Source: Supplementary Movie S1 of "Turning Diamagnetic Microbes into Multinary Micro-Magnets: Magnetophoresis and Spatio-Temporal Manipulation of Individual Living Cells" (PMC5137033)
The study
The authors coat living baker's yeast (Saccharomyces cerevisiae) with shells of iron oxide magnetic nanoparticles and silica, built up in repeated deposition cycles. The number of cycles is meant to set how much magnetic material each cell carries. They test how the coated cells respond to magnets.

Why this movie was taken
It is part of the magnetophoresis tests, in which cells are exposed to a magnetic-field gradient. Two groups are mixed in one sealed slide chamber: cells coated with 3 cycles (blue dye) and cells coated with 7 cycles (red dye). The dyes only mark the group; they do not report magnetization. A permanent magnet beside the chamber, on the right side of the image, gives the weaker of the two gradients used (about 46 mT per cm). Time-lapse confocal microscopy, single panel, colours over a grey image of the cells; stated interval 3 s, clock in seconds printed at upper left, 0 to 75 s. No scale bar; the paper takes a cell as about 5 µm across.

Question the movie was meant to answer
Does either group of cells change position in the weak gradient, and if so, in what direction and how fast?

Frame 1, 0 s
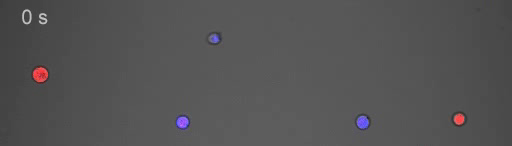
Budding yeast are round, walled fungal cells with no flagella or crawling machinery, so they cannot swim toward anything. Left alone in still fluid, they sink slowly and jitter by Brownian motion, typically only a few micrometres over 75 s for a 5 µm cell. Here each cell carries iron oxide nanoparticles and silica outside its wall, which gives an external field gradient something to pull on. At this size inertia is negligible and viscous drag balances the pull almost at once, so steady drift speed should report magnetic load relative to cell size. The experiment asks whether 3 or 7 coating cycles supply enough force in a weak gradient, with both groups sharing the same fluid so that bulk flow would carry both.

At the start, two 7-cycle cells and three 3-cycle cells lie singly, many diameters apart, so attraction between coated neighbours is probably weak. One 7-cycle cell is farthest from the magnet and the other nearest, with the 3-cycle cells between them. Most look round and unbudded; the upper 3-cycle cell is slightly oval and unevenly stained, perhaps from tilt or focus. The shells are not resolved, and one frame cannot show whether any cell is already moving.

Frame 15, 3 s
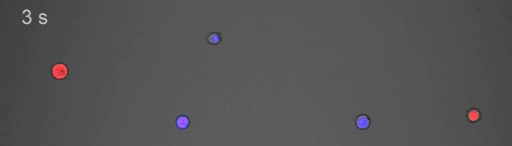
Both 7-cycle cells are already being pulled toward the magnet, while none of the three 3-cycle cells has visibly moved. In 3 s the far 7-cycle cell travels a little over one cell diameter and the near one about one. Taking a cell as 5 µm, that is roughly 2 µm/s, well beyond the sub-micrometre Brownian step expected in this time. For water-like fluid, Stokes drag at that speed implies a pull of about 0.1 pN.

Both paths tilt slightly the same way, so the local gradient is probably a little off-axis. The far cell is faster despite its distance from the magnet. It is also larger, and shell load should grow with surface area while drag grows only with radius, though differences in coating or height above the glass could also contribute.

The still 3-cycle cells argue against uniform flow. Too little iron oxide would explain them, but sticking to the glass is not excluded, since they show almost no jitter either.

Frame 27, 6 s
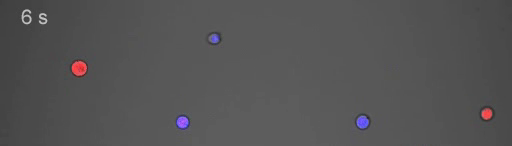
Both 7-cycle cells keep drifting toward the magnet at nearly the same speeds as before, as expected when viscous drag balances a magnetic pull that changes little over this distance. The far cell again covers a little over one diameter and the near one about one, on nearly parallel, slightly tilted paths. That repeatability argues against a start-up disturbance or random jitter.

Over these 6 s the far cell moves about 1.4 times as fast and is about 1.2 times as wide. If shell load scales with surface area, size alone would predict a speed ratio near 1.2. The modest excess could come from a thicker coating or less drag from the glass, but Brownian scatter over two steps could also supply part of it.

A dim, dye-poor patch, possibly the vacuole, stays on the far cell's magnet-facing side. This suggests the cell is gliding rather than rolling, perhaps held in orientation by magnetic torque on an uneven shell.

The three 3-cycle cells still show no displacement, so weak loading and adhesion remain unresolved.

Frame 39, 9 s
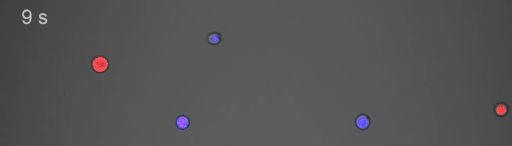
The magnet keeps drawing both 7-cycle cells along with no sign of slowing. The far cell covers about 1.3 diameters and the near one just over one diameter, so their speed ratio stays close to 1.4. Persistent drift at different speeds suggests that each cell has its own balance of magnetic load and drag, although height above the glass may also contribute.

Their paths are not quite parallel: both cells shift sideways by about the same amount, although the far cell advances more. A gradient that changes direction across the field could do this, as could a slow shared drift of the fluid, but only if the 3-cycle cells are held in place.

Those three cells still do not move, which fits weak loading, adhesion or both. In the far 7-cycle cell, the dye-poor patch looks more diffuse and slightly more central, but it still lies a little toward the magnet. A small tilt or focus change could explain the difference, and gliding remains more likely than rolling.

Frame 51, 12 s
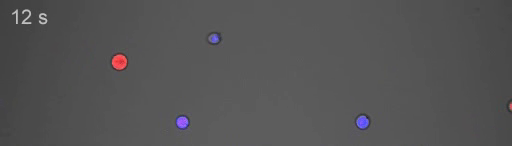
The magnet has drawn the nearer 7-cycle cell about one more diameter toward it, so that only its trailing edge remains in view. The far cell advances about 1.2 diameters, or roughly 2 µm/s. Its nearly constant speed still fits a steady magnetic pull balanced by drag. Its dye-poor patch again looks slightly magnet-facing, so a small tilt or focus change seems likelier than continuous rolling.

The three 3-cycle cells remain in place, and their stillness is becoming informative. A free 5 µm cell in water should wander about a micrometre in 12 s, even near glass, yet none shows a comparable shift. If load rose in proportion to cycle number, free 3-cycle cells should also drift at almost half the 7-cycle speed. Weak loading alone therefore looks insufficient. The 3-cycle cells are probably held to the glass, with too little pull to free them, though adhesion itself is not visible here.

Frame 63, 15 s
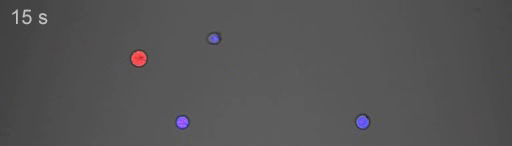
The magnet keeps pulling the far 7-cycle cell at its earlier pace: it gains about 1.2 diameters in 3 s, still roughly 2 µm/s. The nearer 7-cycle cell has now left the view, as its steady drift predicted, so this one cell carries the rest of the 7-cycle evidence for now.

Its dye-poor patch stays on the magnet-facing side. Rolling on the glass without slipping would turn a cell by more than a third of a revolution over this distance and should carry the patch well away. The cell is therefore probably gliding through fluid, perhaps with magnetic torque limiting its rotation.

The three 3-cycle cells still show neither drift nor visible jitter, which continues to favour adhesion alongside weaker loading. The moving cell's tilted path points close to the upper 3-cycle cell. If they meet, the encounter could test how firmly that cell is held.

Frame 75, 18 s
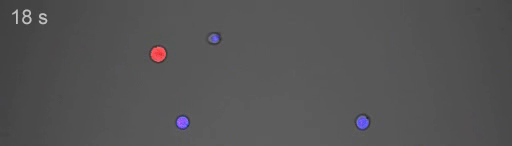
The magnet keeps the 7-cycle cell moving at a constant pace: it gains another 1.2 diameters or so in 3 s, about 2 µm/s, on the same tilted path. Drag is therefore still balancing an almost unchanged pull. Its dye-poor patch is fainter but remains on the magnet-facing side, again favouring gliding, with a slight tilt or focus change.

The path now leads almost directly to the upper 3-cycle cell, about 3.5 diameters away centre to centre. A moving sphere pushes fluid ahead of it, so a free neighbour would be nudged before contact, though nearby glass damps that flow. This neighbour does not shift, which is weak support for adhesion. Its dye looks more concentrated on the magnet-facing side, perhaps because of a small tilt in place or a change in focus.

The other two 3-cycle cells also stay put, and one keeps a dark speck at the same position on its rim, so that cell is not visibly turning either.

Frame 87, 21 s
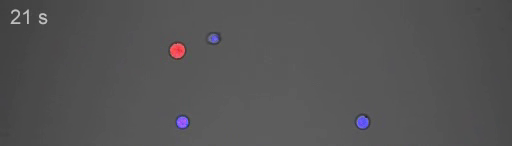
The magnet pulls the 7-cycle cell about 1.2 more diameters in 3 s, still roughly 2 µm/s, so drag continues to balance a nearly constant force. It is now about 2.3 diameters centre to centre from the upper 3-cycle cell, yet it neither speeds up nor bends toward it. Magnetized neighbours can attract, but dipole forces fall very steeply with distance, so the external gradient probably still dominates.

My earlier reading of an almost head-on path needs adjusting: the latest step points slightly to one side of the 3-cycle cell. At this speed their outlines should come close to touching in about 3 s, and an off-centre contact or near pass looks likely, unless they lie at different heights.

The approached cell still shows no clear displacement, and neither do the other two 3-cycle cells. This continues to fit adhesion with weaker loading, though a fluid nudge at this separation might be too small to see.

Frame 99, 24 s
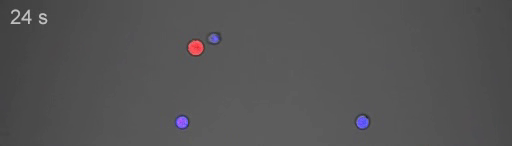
The magnet still carries the 7-cycle cell toward it, but the cell gains only about 1.1 diameters in 3 s, a little under 2 µm/s. That is marginally less than before. Squeezing fluid past a stationary neighbour can add drag at close range, but a change this small may be measurement error.

The 7-cycle cell is now within a fraction of a diameter of the upper 3-cycle cell, so the near-touch I expected by now has not quite happened. Its course still passes to one side of that neighbour without swerving toward it or lurching forward, so any magnetic attraction between their shells remains weaker than the external pull. If both are at the same height, an off-centre collision should follow.

Even at this spacing the 3-cycle cell shows no clear shift. A free cell would probably be nudged by the displaced fluid, so this strengthens the case for adhesion, unless the cells lie at different heights. The other two 3-cycle cells also stay put.

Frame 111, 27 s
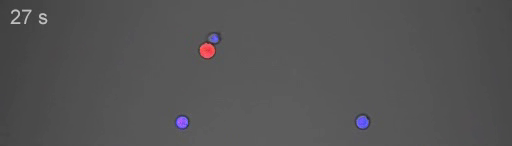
The 7-cycle cell has run into the upper 3-cycle cell and is being steered around it while the magnet keeps pulling. It gains only about 0.7 diameters in 3 s, near 1.2 µm/s, clearly slower than its steady 2 µm/s, and its path now bends away from the neighbour. Their dark rims meet, so the predicted off-centre collision has probably happened. The slowing and deflection together suggest that the cells are close enough in height to block each other. Contact and squeezing fluid from the narrow gap would both add resistance, so the lower speed need not mean a weaker magnetic pull.

The 3-cycle cell does not shift or visibly turn, although a free cell should have been pushed aside. This is the strongest evidence so far that it is held to the glass, at least against a push on the order of 0.1 pN. Its stillness therefore cannot measure its magnetic load. Whether the shells will cling or slide past is not yet clear. The other two 3-cycle cells remain still.

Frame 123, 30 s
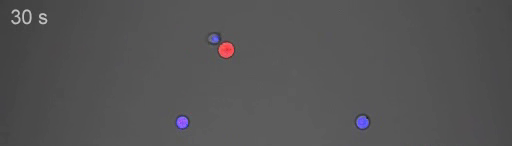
The magnet has pulled the 7-cycle cell around the upper 3-cycle cell, and the two have not stuck together firmly enough to hold it. The moving cell advances about 1.2 diameters in 3 s, back to roughly 2 µm/s, and is now on the neighbour's magnet-facing side. This recovery supports a temporary obstruction at 27 s rather than a loss of magnetic pull. The rims remain close, so weak attraction could persist, but it does not measurably slow this step.

The 3-cycle cell is neither carried along nor pushed aside. Its dye again looks concentrated toward the magnet, but it did so at 18 s too, before any contact, so this is no sign that the push rocked it. Staying put through the whole pass strengthens the case for adhesion to the glass. The faint central patch in the 7-cycle cell shifts only slightly, suggesting it slid past with little net rotation. The other two 3-cycle cells remain stationary.

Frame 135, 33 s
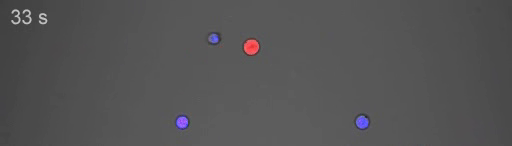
The magnet has pulled the 7-cycle cell clear of the upper 3-cycle cell, so any adhesion or magnetic attraction between their shells was too weak to hold them together. The possible lingering attraction I raised at 30 s now looks unimportant: the gap is wide, and the 3-cycle cell was not dragged along.

The freed cell covers about 1.5 diameters in 3 s, near 2.5 µm/s, roughly a quarter faster than its steady pace before the encounter. That is well outside the small step-to-step scatter seen earlier, and the field gradient should change little over so short a distance. One possibility is that climbing partly over the neighbour lifted the cell farther from the glass, where drag is lower, but frame-timing variation could also explain a single fast step. Its path tilts slightly sideways again, as expected if the collision caused only a temporary detour.

The upper 3-cycle cell ends the encounter where it began, to within a small fraction of its width, and the other two also stay in place.

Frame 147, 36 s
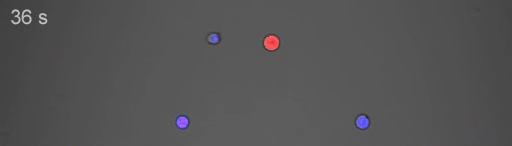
The magnet goes on pulling the freed 7-cycle cell, and its speed has settled back to the pre-collision value. It covers about 1.2 diameters in 3 s, or roughly 2 µm/s, so the fast step at 33 s was brief. If the cell did ride up on its neighbour, it could have sunk back in this time, since a 5 µm yeast cell typically settles at about 1 µm/s or more. Uneven frame timing would look the same. Either way, the encounter left no lasting change in the balance of pull and drag, so the cell probably lost little of its magnetic shell.

A faint dye-poor spot stays near the cell's centre, again favouring gliding over rolling.

The upper 3-cycle cell shows no delayed shift now that its neighbour has gone, so it was neither loosened nor pulled after it. The other two remain fixed, still consistent with adhesion to the glass.

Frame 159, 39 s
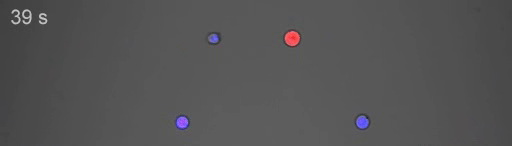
The magnet keeps drawing the remaining 7-cycle cell along at its steady pace: it covers about 1.25 diameters in 3 s, roughly 2 µm/s, with the same slight sideways tilt as before the collision. With two ordinary steps in a row, the detour has left no lasting trace in speed or heading, so the cell's magnetic load and the local gradient both look essentially unchanged. No other cell in view lies on its course, so nothing visible should interrupt the drift.

The dim spot stays close to the cell's centre, slightly toward the magnet, as it has at every step so far. A dim centre alone could come from the focal plane or light path through a sphere and would persist even in a rolling cell. The small offset that never swings away from the magnet is the better sign of gliding, but it is slight, so confidence is moderate.

The three 3-cycle cells remain in place. Over 39 s, free cells near glass should typically wander a micrometre or two, so adhesion remains the likelier explanation, and their magnetic load stays untested.

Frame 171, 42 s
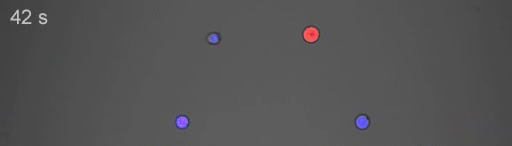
The magnet's pull on the remaining 7-cycle cell is still balanced by drag: the cell gains about 1.2 diameters in 3 s, again roughly 2 µm/s, on the same slightly tilted course. Its steadiness makes sense at this scale. The cell has travelled about 0.1 mm since the start, over which a gradient of 46 mT per cm changes the field by only about 0.5 mT, so the force on its shell should hardly vary unless the gradient itself changes sharply. The dim central spot looks a little sharper, probably from focus, and says little about rolling.

The three stationary cells have not shifted, and adhesion still fits best. I have counted all three as 3-cycle cells, but the lower one farther from the magnet also shows some of the 7-cycle dye signal. Dye transfer after mixing or spectral bleed-through could cause this, so its group is less certain than the others'.

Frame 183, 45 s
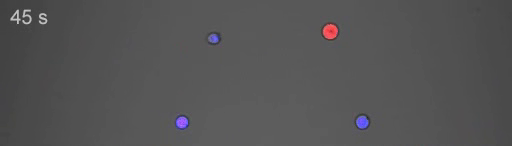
The magnet keeps pulling the 7-cycle cell against steady drag: it gains about 1.2 diameters in 3 s, again roughly 2 µm/s, with the same slight sideways tilt. The lower 3-cycle cell nearer the magnet is several diameters off this course, so contact with it is unlikely.

This constant speed allows a rough estimate of the shell's load. A pull near 0.1 pN in a gradient of 46 mT per cm needs a magnetic moment of about 2 × 10⁻¹⁴ A·m². Fully magnetized iron oxide would supply that with only a few tenths of a picogram. The actual load is probably larger, because the particles may be only partly magnetized and nearby glass raises drag. The cell's assumed size adds further uncertainty.

The three stationary cells show no displacement, which still fits adhesion, so the same estimate cannot be made for the 3-cycle coating.

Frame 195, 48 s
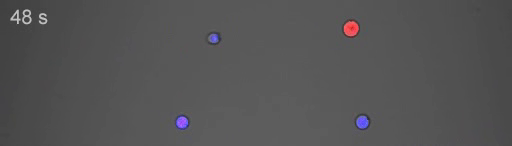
The magnet continues to pull the 7-cycle cell against steady drag. The cell gains about 1.25 diameters in 3 s, still roughly 2 µm/s, on the same slightly tilted course. It has now drawn almost level with the lower 3-cycle cell nearer the magnet but more than five diameters to its side, too far for their shells or the displaced fluid to matter much.

Travelling this far without catching suggests that the glass is not uniformly sticky to coated yeast. If the 3-cycle cells are held, they may have settled and bonded before filming, or their thinner shells may expose a stickier surface; the movie cannot separate these. A weaker magnetic pull could also leave them resting on the glass long enough to bond, so light loading and adhesion need not be rival explanations.

All three remain in place. With so few cells, the contrast between groups is clear here but still does not measure the 3-cycle load.

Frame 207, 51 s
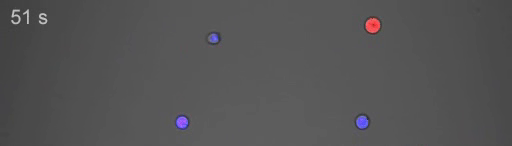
The magnet has now drawn the 7-cycle cell past the level of the lower 3-cycle cell nearest it. The 7-cycle cell gains about 1.35 diameters in 3 s, slightly more than usual but still a little over 2 µm/s, with the same slight sideways tilt. Drag still balances an almost unchanged pull, and one slightly long step is within what random jitter could add.

In its drift so far, this cell has passed through the whole range of distances from the magnet occupied by the three stationary cells, and apart from the steps around the collision its speed hardly varied. A weak spot in the gradient along the magnet's direction is therefore an unlikely reason for their stillness. The difference more probably lies in the cells themselves, through lighter shells, attachment to the glass, or both, although the lower two lie well to the side of its path.

None of the three stationary cells shifts as the 7-cycle cell passes, and adhesion remains likely, so their own magnetic response is still unmeasured.

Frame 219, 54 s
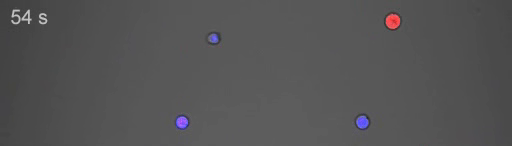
The magnet keeps pulling the 7-cycle cell against steady drag: it gains about 1.25 diameters in 3 s, roughly 2 µm/s, with the same slight sideways tilt. The path stays straight because the pull far outweighs thermal agitation. A force near 0.1 pN acting over one 5 µm diameter does work of about 100 times the thermal energy, so Brownian motion can only add small scatter. For a free cell of this size, that scatter should be at most about half a micrometre per 3 s step, and less close to glass. Apart from the collision, this cell's steps have varied by only about 0.3 µm, or a twentieth of a diameter. These differences are therefore probably thermal or measurement noise, not changes in its magnetic load.

The three stationary cells lack even that scatter: their positions relative to one another vary at least several times less, by only a few hundredths of a micrometre. Lighter shells would reduce their drift but not their thermal jitter, so attachment to the glass is still the best explanation for such complete stillness.

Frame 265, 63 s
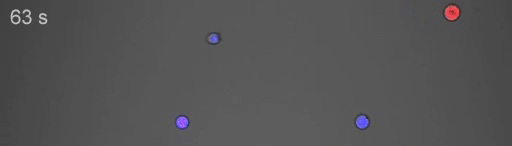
The magnet keeps pulling the remaining 7-cycle cell against steady drag. It gains about 3.6 diameters in 9 s, in three nearly equal steps, still roughly 2 µm/s. Its sideways shift shrinks a little with each step, so its course is turning slightly more directly toward the magnet. The local gradient could be changing direction, but the change is close to the expected thermal scatter.

The three stationary cells still do not move, and one also shows no turning: the lower 3-cycle cell nearer the magnet keeps the dark speck at nearly the same place on its rim. A free 5 µm cell in water should turn by roughly 50° through thermal agitation over the 45 s since I first noted that speck. Attachment to the glass would stop both turning and jitter. Magnetic torque on an uneven shell could hold orientation too, but it would not suppress sideways jitter, so attachment remains the better single explanation.

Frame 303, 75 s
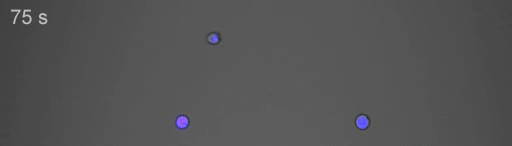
The magnet pulls the last 7-cycle cell out of view, completing a drift toward it that lasted more than 70 s. The cell gains about 1.2 diameters in each of two 3 s steps, but only about 0.9 in the next, near 1.5 µm/s. Its sideways motion reverses over the two normal steps and then resumes in the slow one. Both departures exceed this cell's usual scatter, and they come as its path crosses a small fixed mark in the view. If that mark is something on the glass, the cell may have skirted it, much as it did its neighbour at 27 s; if not, local drag or uneven frame timing could be involved. A lasting change in the gradient is unlikely, because the original tilt returns.

The three stationary cells end where they began. Both 7-cycle cells moved toward the magnet at roughly 1.5 to 2 µm/s, as expected if their shells respond to this weak gradient. The 3-cycle cells showed no response, but probable attachment to the glass means this does not prove their load too small to move a free cell. Cells that are held also cannot exclude a slow flow of the fluid.

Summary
Yeast cannot swim, so a cell moves steadily here only if something outside pulls or carries it. The magnet pulls on the iron oxide shell, and viscous drag balances that pull almost at once, giving a constant drift speed. Both 7-cycle cells were already drifting toward the magnet by 3 s. The nearer one left view by 15 s. The farther one crossed nearly the whole field at about 1.2 diameters per 3 s and was gone by 75 s. Apart from the collision and a brief disturbance near the end, its steps varied by only about 5%, which implies a nearly constant pull, probably about 0.1 pN.

At 27 s this cell met the upper 3-cycle cell, slowed and was deflected. By 30 s it had regained its pace, and by 33 s it was clear, so the shells did not cling enough to hold it. The struck cell stayed in place. None of the three 3-cycle cells moved relative to the others by more than a few hundredths of a diameter in 75 s, far less than thermal jitter should move free cells. They were therefore probably attached to the glass, and held cells cannot by themselves rule out a slow flow.

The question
Both 7-cycle cells move toward the magnet, along slightly tilted paths. Taking a cell as 5 µm across, the farther one travels at about 2 µm/s and the nearer at about 1.5 µm/s. The 3-cycle cells show no measurable drift. The 0, 15, 30, 45 and 75 s frames show this contrast, and the 3 to 12 s frames show the nearer 7-cycle cell.

The movie answers the question clearly for these five cells but only partly for the two coatings. The sample is small, there is no run without the magnet, and the 3-cycle cells were probably stuck. The paper's companion movie in the stronger gradient helps: there, three free 3-cycle cells do drift toward the magnet, at roughly half to two-thirds the speed of the 7-cycle cells. Different speeds for the two groups in one fluid favour a magnetic pull over flow. Half that 3-cycle speed, as expected if the pull scales with the gradient, would still carry a free cell about ten diameters in 75 s. The stillness here therefore does not show that three cycles give too little magnetic load to move a free cell.

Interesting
First, the 3-cycle cells lacked even Brownian jitter, and one stayed put when struck. Thinner shells may leave a stickier surface, or weakly pulled cells may rest on the glass long enough to bond. In the stronger gradient one 3-cycle cell at the edge of view also stayed put while others drifted, so sticking varies between cells. I am fairly confident of attachment but not of its cause. Tracking 3-cycle, 7-cycle and uncoated cells on non-stick glass, with and without the magnet, would test this.

Second, the farther 7-cycle cell was about 1.4 times as fast as the nearer and about 1.2 times as wide. Size could explain much of this, and shell load may also vary between cells given the same number of cycles. In the stronger gradient, two 7-cycle cells of clearly different size drifted at almost the same speed, so size alone is not a reliable guide. Confidence is low to moderate, because height above the glass also changes drag and the nearer cell was followed for only three full steps. Measuring iron per cell alongside speed and height would help.

Third, the lower 3-cycle cell farther from the magnet also carries some 7-cycle dye signal. Dye transfer, bleed-through or mistaken group identity could explain it; my confidence in any one is low. Singly stained controls and mixing the groups for different times would distinguish these.

